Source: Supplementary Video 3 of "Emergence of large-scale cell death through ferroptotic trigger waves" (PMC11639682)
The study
The authors study ferroptosis, an iron- and lipid-peroxidation-dependent form of cell death, and ask how death is coordinated in space and time within large cell populations. They use cultured human retinal pigment epithelial (RPE-1) cells treated with erastin, which blocks cystine uptake, and expose a small area to blue light to control where and when death starts.

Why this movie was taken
It images lipid peroxidation together with cell death in erastin-treated RPE-1 cells. Yellow is the lipid peroxidation probe C11-BODIPY 581/591. Cyan is a nuclear dye (siR-DNA in the standard assay); its increase, from cyan to white, is the death reporter. The red dashed circle marks the blue-light area (about 0.2 mm², 432 nm, 8 h after erastin in the standard assay). It is a single widefield panel after a title card. Yellow lines and hour labels were added by the authors to outline the lipid peroxidation signal at times after illumination. Frame interval for this file is not stated (generally 1 h). Scale bar 400 µm.

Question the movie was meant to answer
After local illumination, where and when do lipid peroxidation and cell death appear, and how do the two signals relate in space and time?

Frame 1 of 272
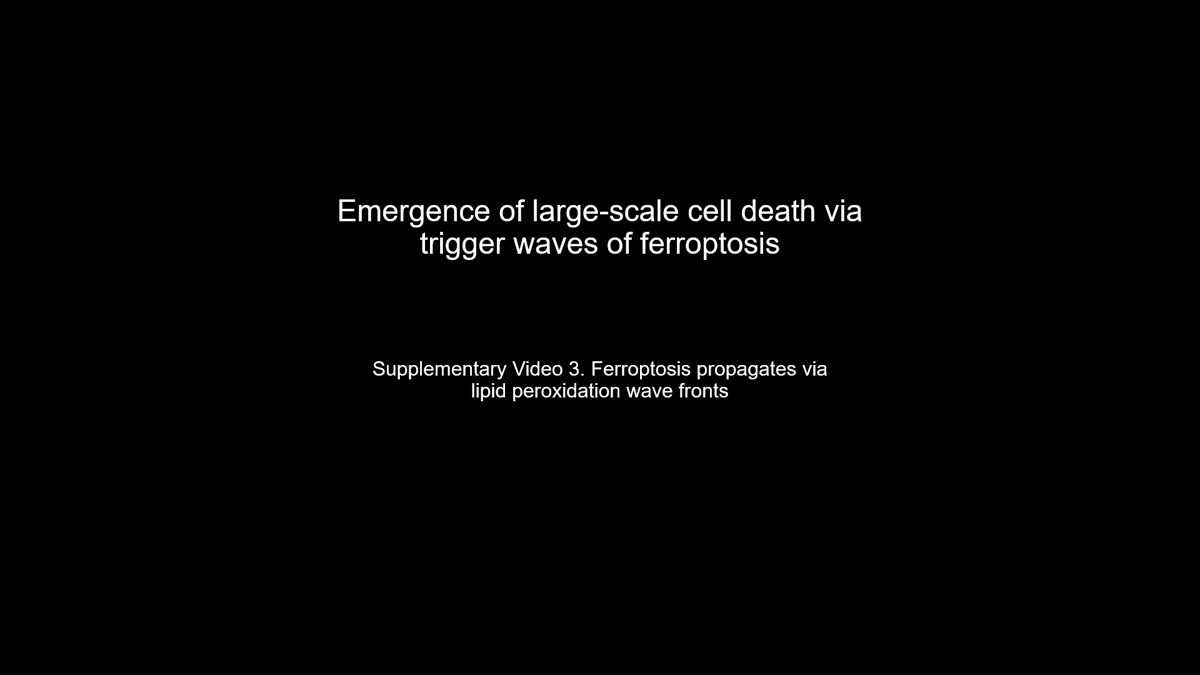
RPE-1 cells are adherent human retinal epithelial cells that normally keep their membranes from oxidising by importing cystine through system xc⁻. They reduce it to cysteine and build glutathione, which GPX4 uses to detoxify lipid hydroperoxides. Erastin blocks that import, so glutathione should fall while labile iron keeps converting hydroperoxides into radicals that attack neighbouring polyunsaturated lipids. From other work, a cell in this state can tip from contained peroxidation into a self-amplifying chain reaction that ends in membrane rupture, which is ferroptosis.

The experiment gives this sensitised population a local push: blue light, probably by generating reactive oxygen species, starts damage in a small patch. C11-BODIPY reports oxidation of membrane lipids, and the nuclear dye brightens as cells die. If death stays in the patch, light alone explains it; if peroxidation advances into unlit cells at a steady speed without fading, each cell must be re-igniting the next. A diffusing toxic product would instead slow and weaken with distance.

The state of the cells cannot yet be read, because this frame is only a title card. Its wording, that ferroptosis propagates by lipid peroxidation fronts, is the authors' conclusion, still to be tested against the images.

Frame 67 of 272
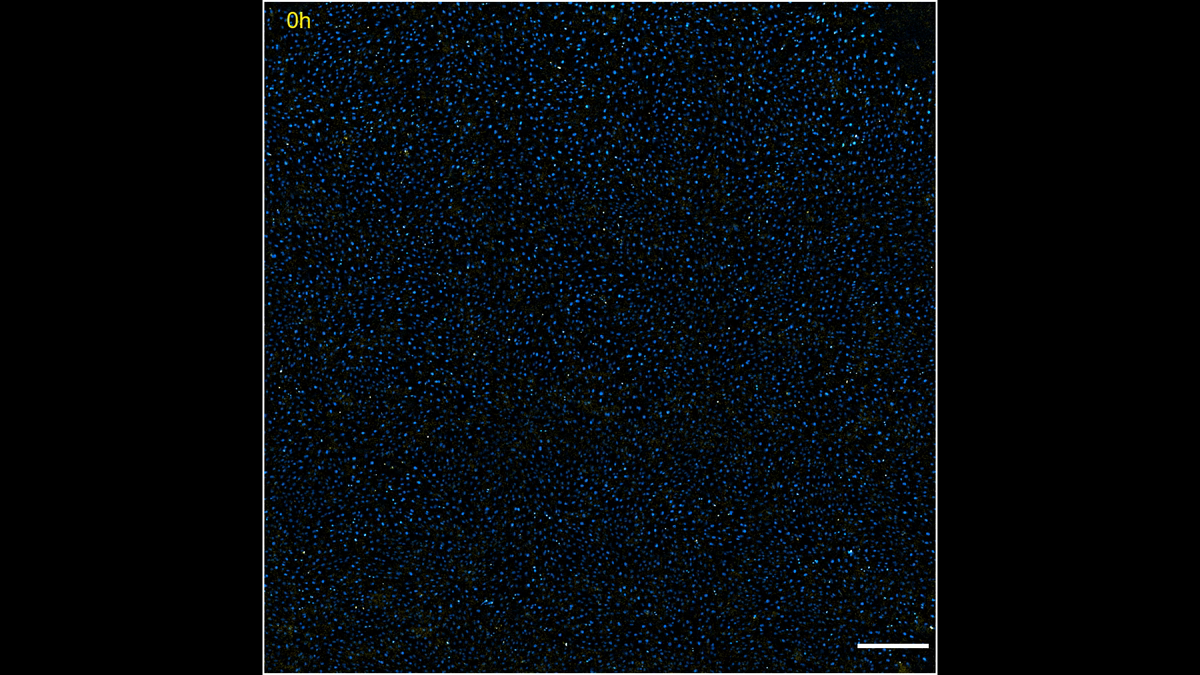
The RPE-1 population is still holding its membrane oxidation in check at 0 h, the authors' time zero for illumination. The C11-BODIPY signal is only a faint, patchy haze with no focus or front. Thousands of nuclei keep a low, fairly even siR-DNA signal across a field nearly 4 mm wide, so most cells are probably alive. If erastin was given 8 h earlier, as in the standard assay, glutathione has probably dropped, but the remaining GPX4 activity and other radical-trapping defences still keep pace with peroxide formation.

A few isolated nuclei or fragments are already bright. They are probably background deaths or debris, and no cluster of death surrounds them, which suggests that a lone dying cell does not readily ignite this sheet, though one time point cannot prove it. The near-continuous carpet of cells gives any later spread a path, and this quiet baseline means a later front could not be mistaken for pre-existing oxidation.

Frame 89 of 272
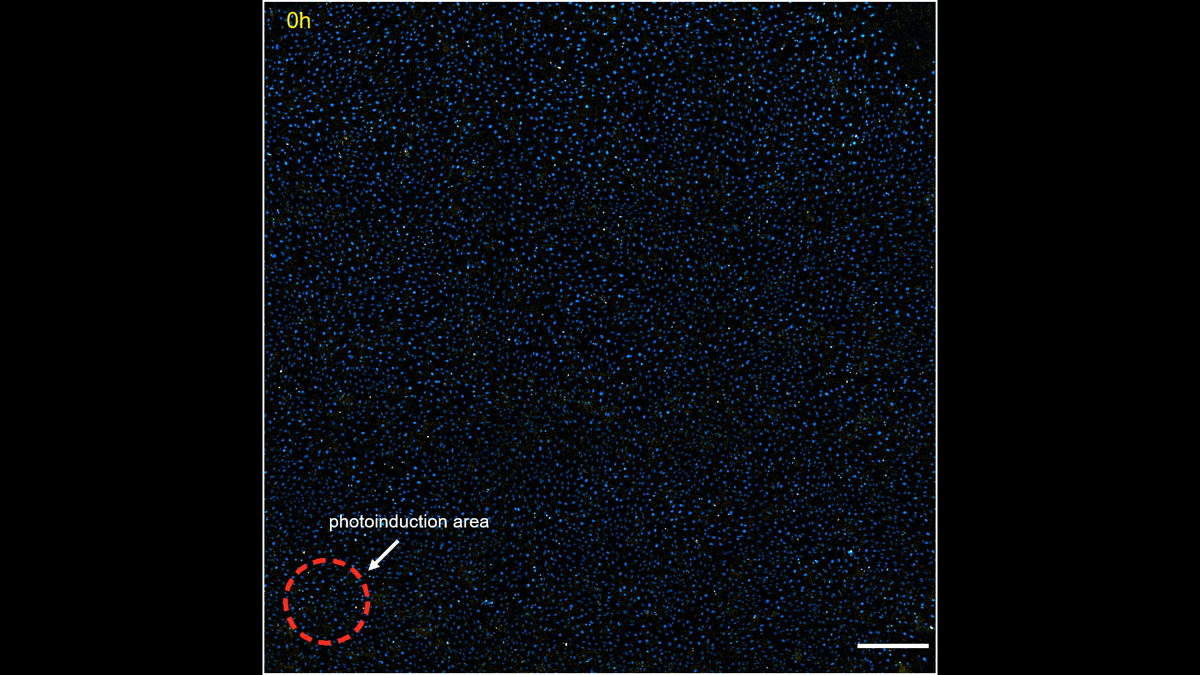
The RPE-1 cells have not changed. The clock still reads 0 h and the same nuclei sit in the same places, so this is a held image that says nothing about how quickly cells respond to light.

What is new is the marked photoinduction area, about 0.45 mm across and roughly 1% of the field. The cells inside it match their neighbours, with faint C11-BODIPY signal, low siR-DNA and only a few bright specks like those elsewhere. The patch is therefore not visibly more oxidised or dying beforehand, and any focus that appears there can reasonably be attributed to the light.

Because the patch lies near one corner, almost all the other cells are unlit, and the sheet runs more than 4 mm to the opposite corner. That distance will separate relay from diffusion: cells re-igniting one another should keep a steady pace, whereas a product diffusing from the patch should need disproportionately longer to reach farther cells.

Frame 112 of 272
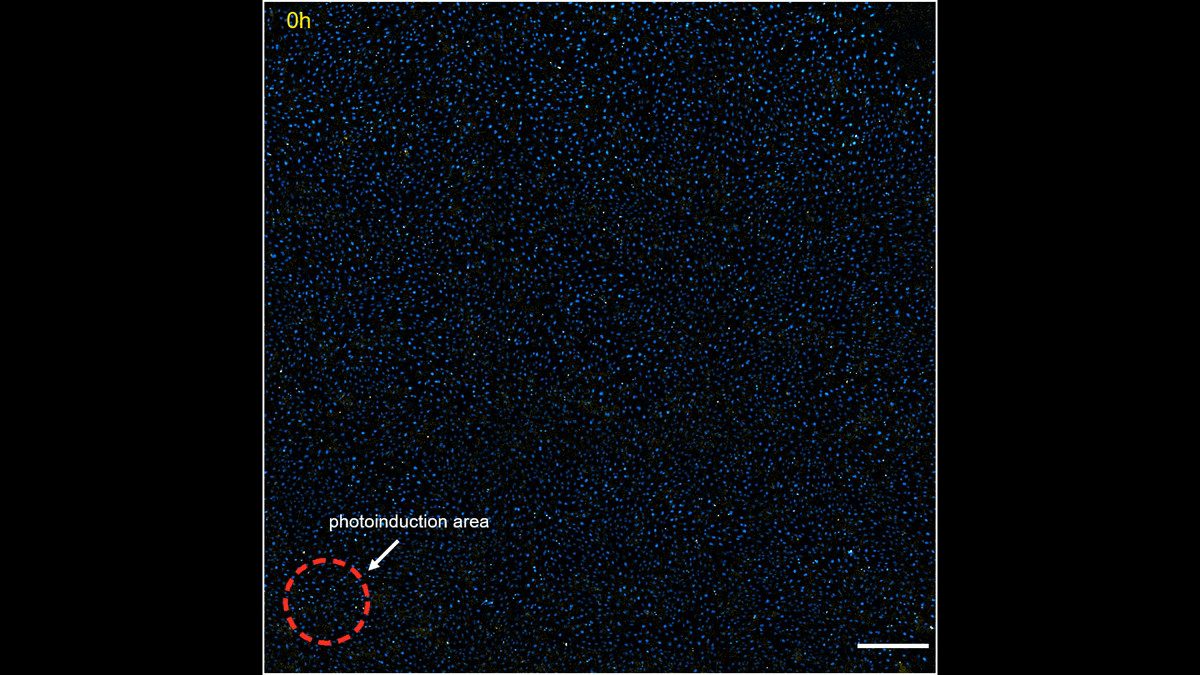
The RPE-1 cells show no response over this interval because biological time has not advanced: the clock still reads 0 h, and the nuclei and faint C11-BODIPY patches are unchanged inside and outside the photoinduction area. This is still the held starting image, so the lack of peroxidation or death cannot be taken as a lag after light or as evidence that the cells resist it.

One qualification to the earlier "near-continuous carpet" is that nuclei are sparse or missing in the corner farthest from the illuminated patch, which may be a real gap in the sheet or the edge of the usable field. If lipid peroxidation does spread that far, a failure to continue there could simply reflect a lack of cells to oxidise, not a signal that has run out.

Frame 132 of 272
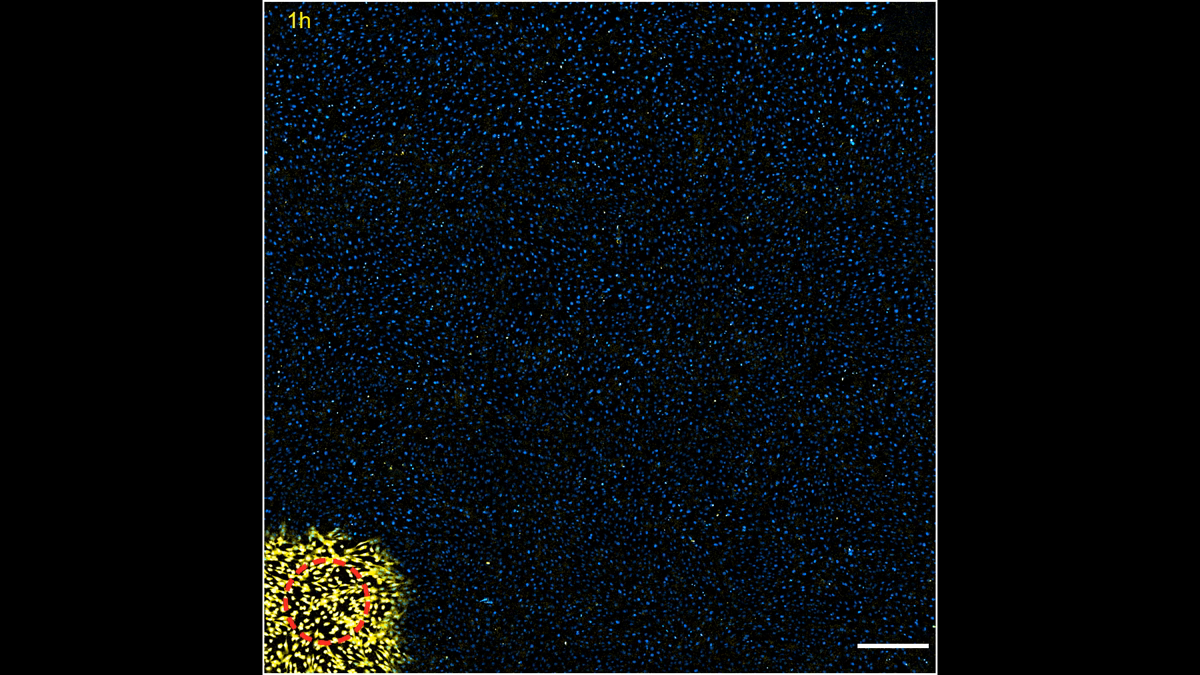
The RPE-1 cells in and around the illuminated patch have lost control of membrane oxidation within the first hour. C11-BODIPY now reports strong lipid peroxidation in nearly every cell there, while the rest of the sheet stays at baseline. The light has probably pushed glutathione-depleted cells past the point where GPX4 can clear hydroperoxides, letting iron-driven radical chains run away.

Oxidised cells already extend roughly 150–200 µm beyond the circle, several cell widths into the surrounding sheet. This fits early cell-to-cell spread, but scattered light could also explain it; continued advance would separate them.

The patch also shows stages of damage. Many central cells look compact with gaps between them, and several have whitish nuclear centres, suggesting that death has begun. Cells at the rim are elongated and more weakly oxidised, so peroxidation probably precedes death. Signal falls to baseline within a few cells at the rim, as expected for a threshold response.

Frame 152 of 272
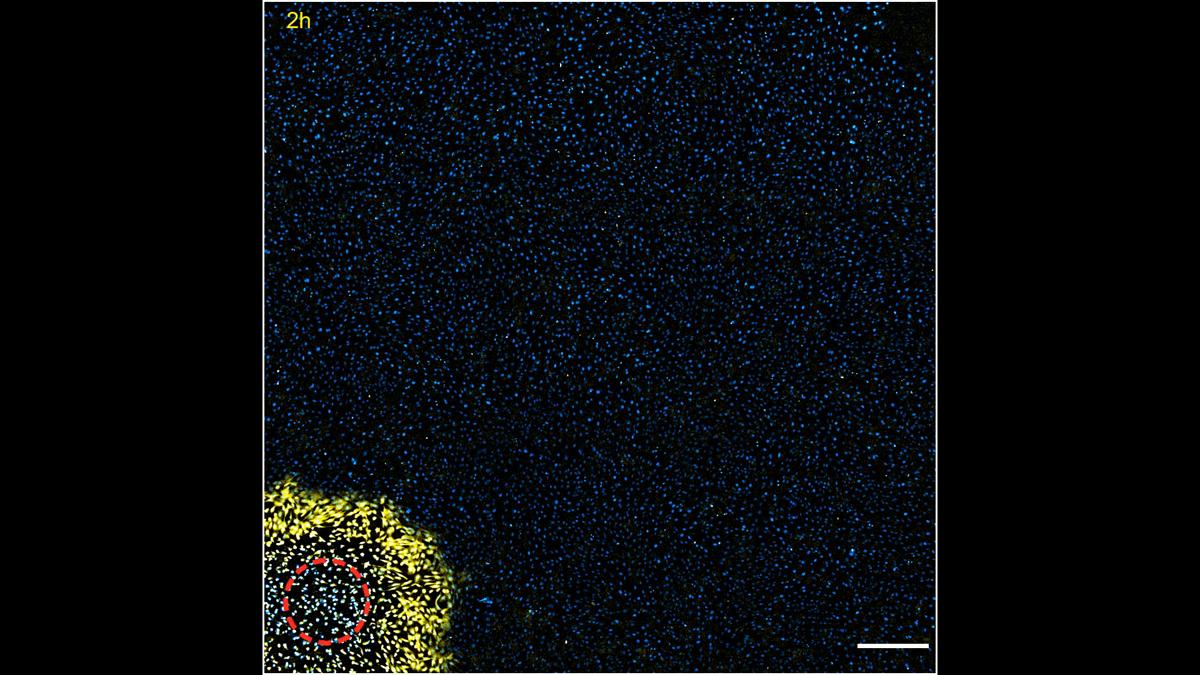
The RPE-1 sheet now carries lipid peroxidation outward as a front, with death following behind it. Between 1 h and 2 h, C11-BODIPY switched on in unlit cells another 210–270 µm out, roughly 4 µm/min, recruiting cells that were at baseline an hour ago. Scattered light alone now explains this poorly unless it acts with a graded delay. The edge stays steep and the second hour's advance is no smaller than the first's, favouring re-ignition by each newly oxidised cell, although two intervals cannot exclude diffusion.

Behind the front, cells in and around the patch have shrunk to compact remnants with bright, whitish siR-DNA nuclei, leaving wide gaps. Their C11-BODIPY signal has faded, probably because ruptured cells lose membrane and probe rather than because they recovered. Compact remnants reach beyond the circle, close to the previous hour's peroxidation edge, so a cell probably collapses roughly an hour after its lipids oxidise. The death reporter starts earlier: strongly oxidised, still-elongated cells within about 100 µm of the edge already have siR-DNA signal nearly twice that of resting cells. Nuclear damage therefore seems to begin soon after peroxidation, with shrinkage later.

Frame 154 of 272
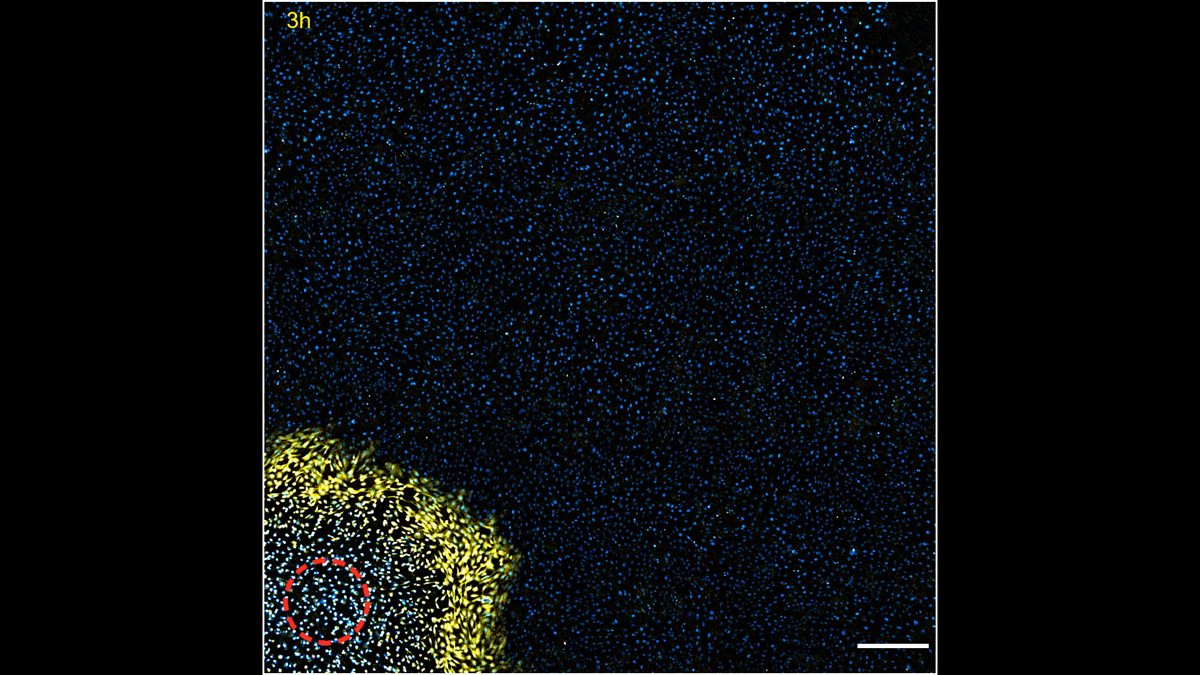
The RPE-1 sheet is sustaining the peroxidation front without losing speed. Between 2 h and 3 h, C11-BODIPY switched on in another 190–380 µm of unlit cells, typically about 255 µm or 4 µm/min, matching the previous hour, with one flank running well ahead of the other. Damage spreading passively from the patch should be slowing by now, so this strengthens the case that newly oxidised cells re-ignite their neighbours. No separate foci appear ahead, which argues against spontaneous, independent ignition.

Death keeps pace. Compact, whitish remnants now reach close to the 2 h front, supporting the roughly one-hour delay from oxidation to collapse. Between them lies a band of strongly oxidised, often elongated cells about 350–450 µm deep, probably the active source of the wave. Only the weakly oxidised cells at its leading edge keep nuclei near resting brightness and are likely just crossing threshold; in more strongly oxidised cells close behind them, siR-DNA has already risen.

Remnants in the illuminated patch are losing their remaining C11-BODIPY signal, as spent cells would. Whiteness there can partly reflect overlap of the two signals, so shrinkage is useful supporting evidence of death.

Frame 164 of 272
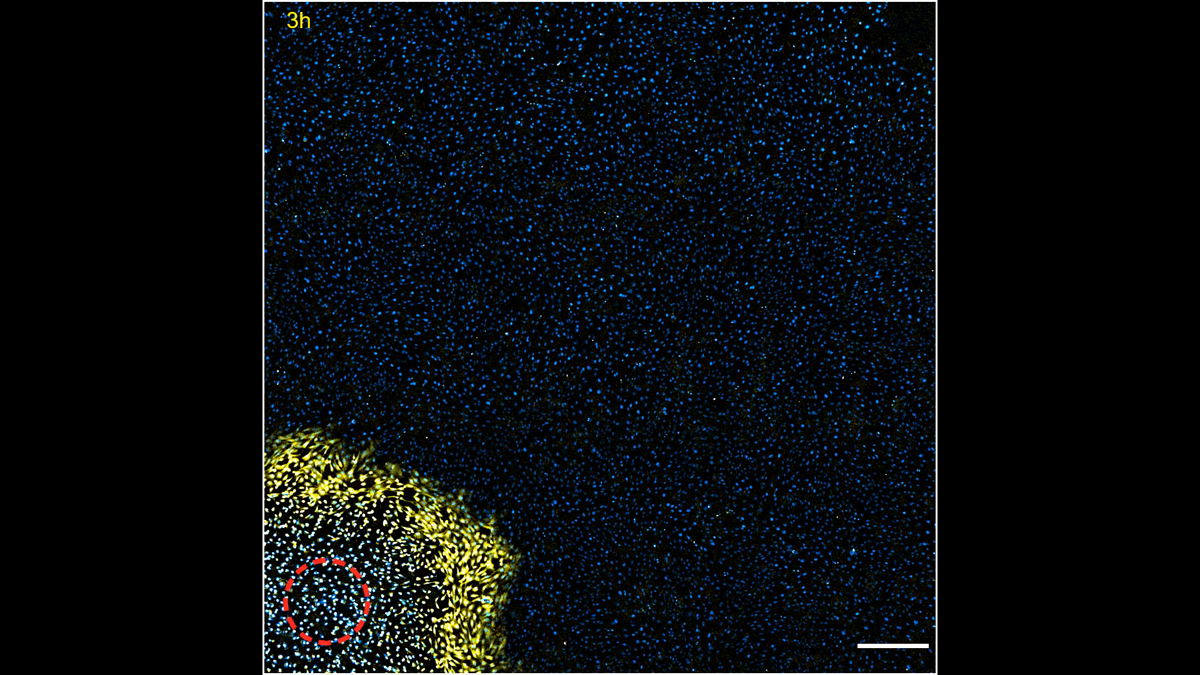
The RPE-1 cells show no new response because the clock still reads 3 h. The peroxidation front, the oxidised band and the dead zone all stay where they were, so this is a held image, and the front has not stalled.

The held image does let the sequence within a cell be timed, because distance behind the front stands in for time since ignition. With the front moving at roughly 4–5 µm/min, siR-DNA is already about halfway to its later level some 50–100 µm behind the edge, perhaps 10–20 min after C11-BODIPY rises. Loss of strong C11-BODIPY and collapse come about 350 µm back, 70–90 min after ignition. The death reporter therefore begins to respond soon after peroxidation, although whether that early rise marks death or membrane damage on the way to it cannot be told here. Cells could pass damage on throughout this period, so ignition need not wait for collapse.

Isolated bright nuclei far ahead of the front still have no halo of C11-BODIPY signal at 3 h. This supports the earlier suggestion that a lone dying cell rarely ignites this sheet, and that spread probably needs many oxidised cells acting together. Some specks may only be debris, though.

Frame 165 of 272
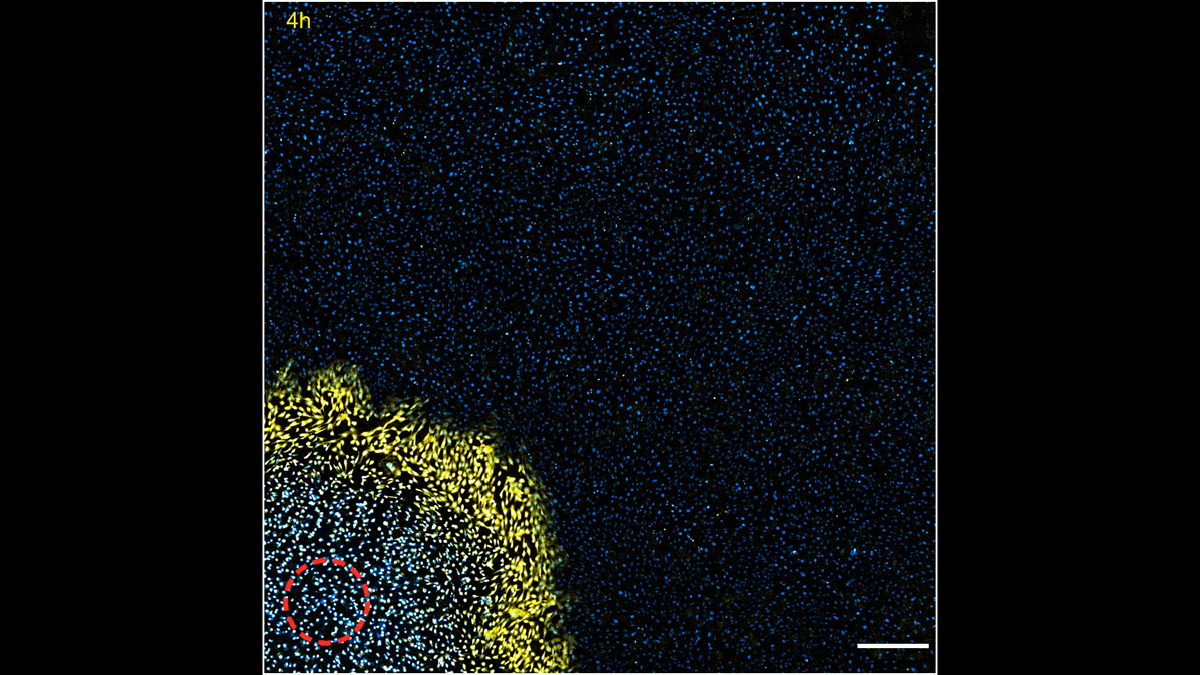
The RPE-1 cells now relay lipid peroxidation outward faster than before. Between 3 h and 4 h, C11-BODIPY switched on in another 290–390 µm of unlit cells along most of the front, about 5–6.5 µm/min against roughly 4 µm/min in the two previous hours, putting the front roughly 1.3 mm from the patch centre. Simple diffusion from the patch, with radius growing as the square root of time, would have added only about 150 µm this hour, so local re-ignition fits much better.

The front has become scalloped, with lobes on either side of a lagging notch. Each stretch probably advances according to its own cells, perhaps their contacts, alignment or remaining antioxidant capacity; no fully resistant island is visible.

Behind it, many cells that were elongated and strongly oxidised at 3 h have become compact, whitish remnants, while the older dead zone keeps its siR-DNA signal but loses C11-BODIPY. The oxidised band stays roughly 330–500 µm deep, so collapse is following at a similar speed. Cells well ahead remain at baseline.

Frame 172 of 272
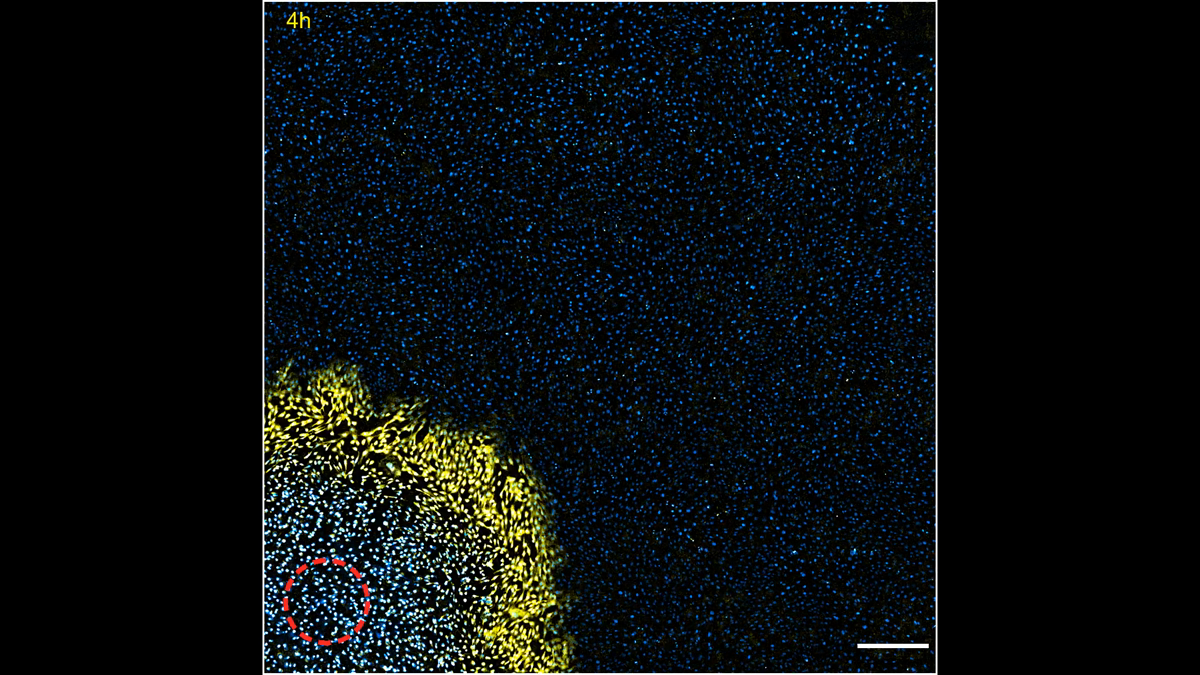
The RPE-1 sheet shows no new biology here: the clock still reads 4 h, and the oxidised band, the dead zone and the resting cells ahead are all unchanged. This is a held image, so the pause does not mean the front has stalled or that cells ahead are resisting it.

The still image does show how evenly the wave has travelled. Oxidised cells reach about 1.3–1.4 mm from the patch centre along both edges of the field and on the diagonal between them, with only the notch lagging, by roughly 150–200 µm. That near-circular shape suggests most cells were similarly primed by erastin and relay at similar speeds. It also argues against steady flow of the medium carrying a toxic product, which should stretch the wave downstream, although only about a quarter of the circle is well sampled. The notch probably reflects local differences in the cells.

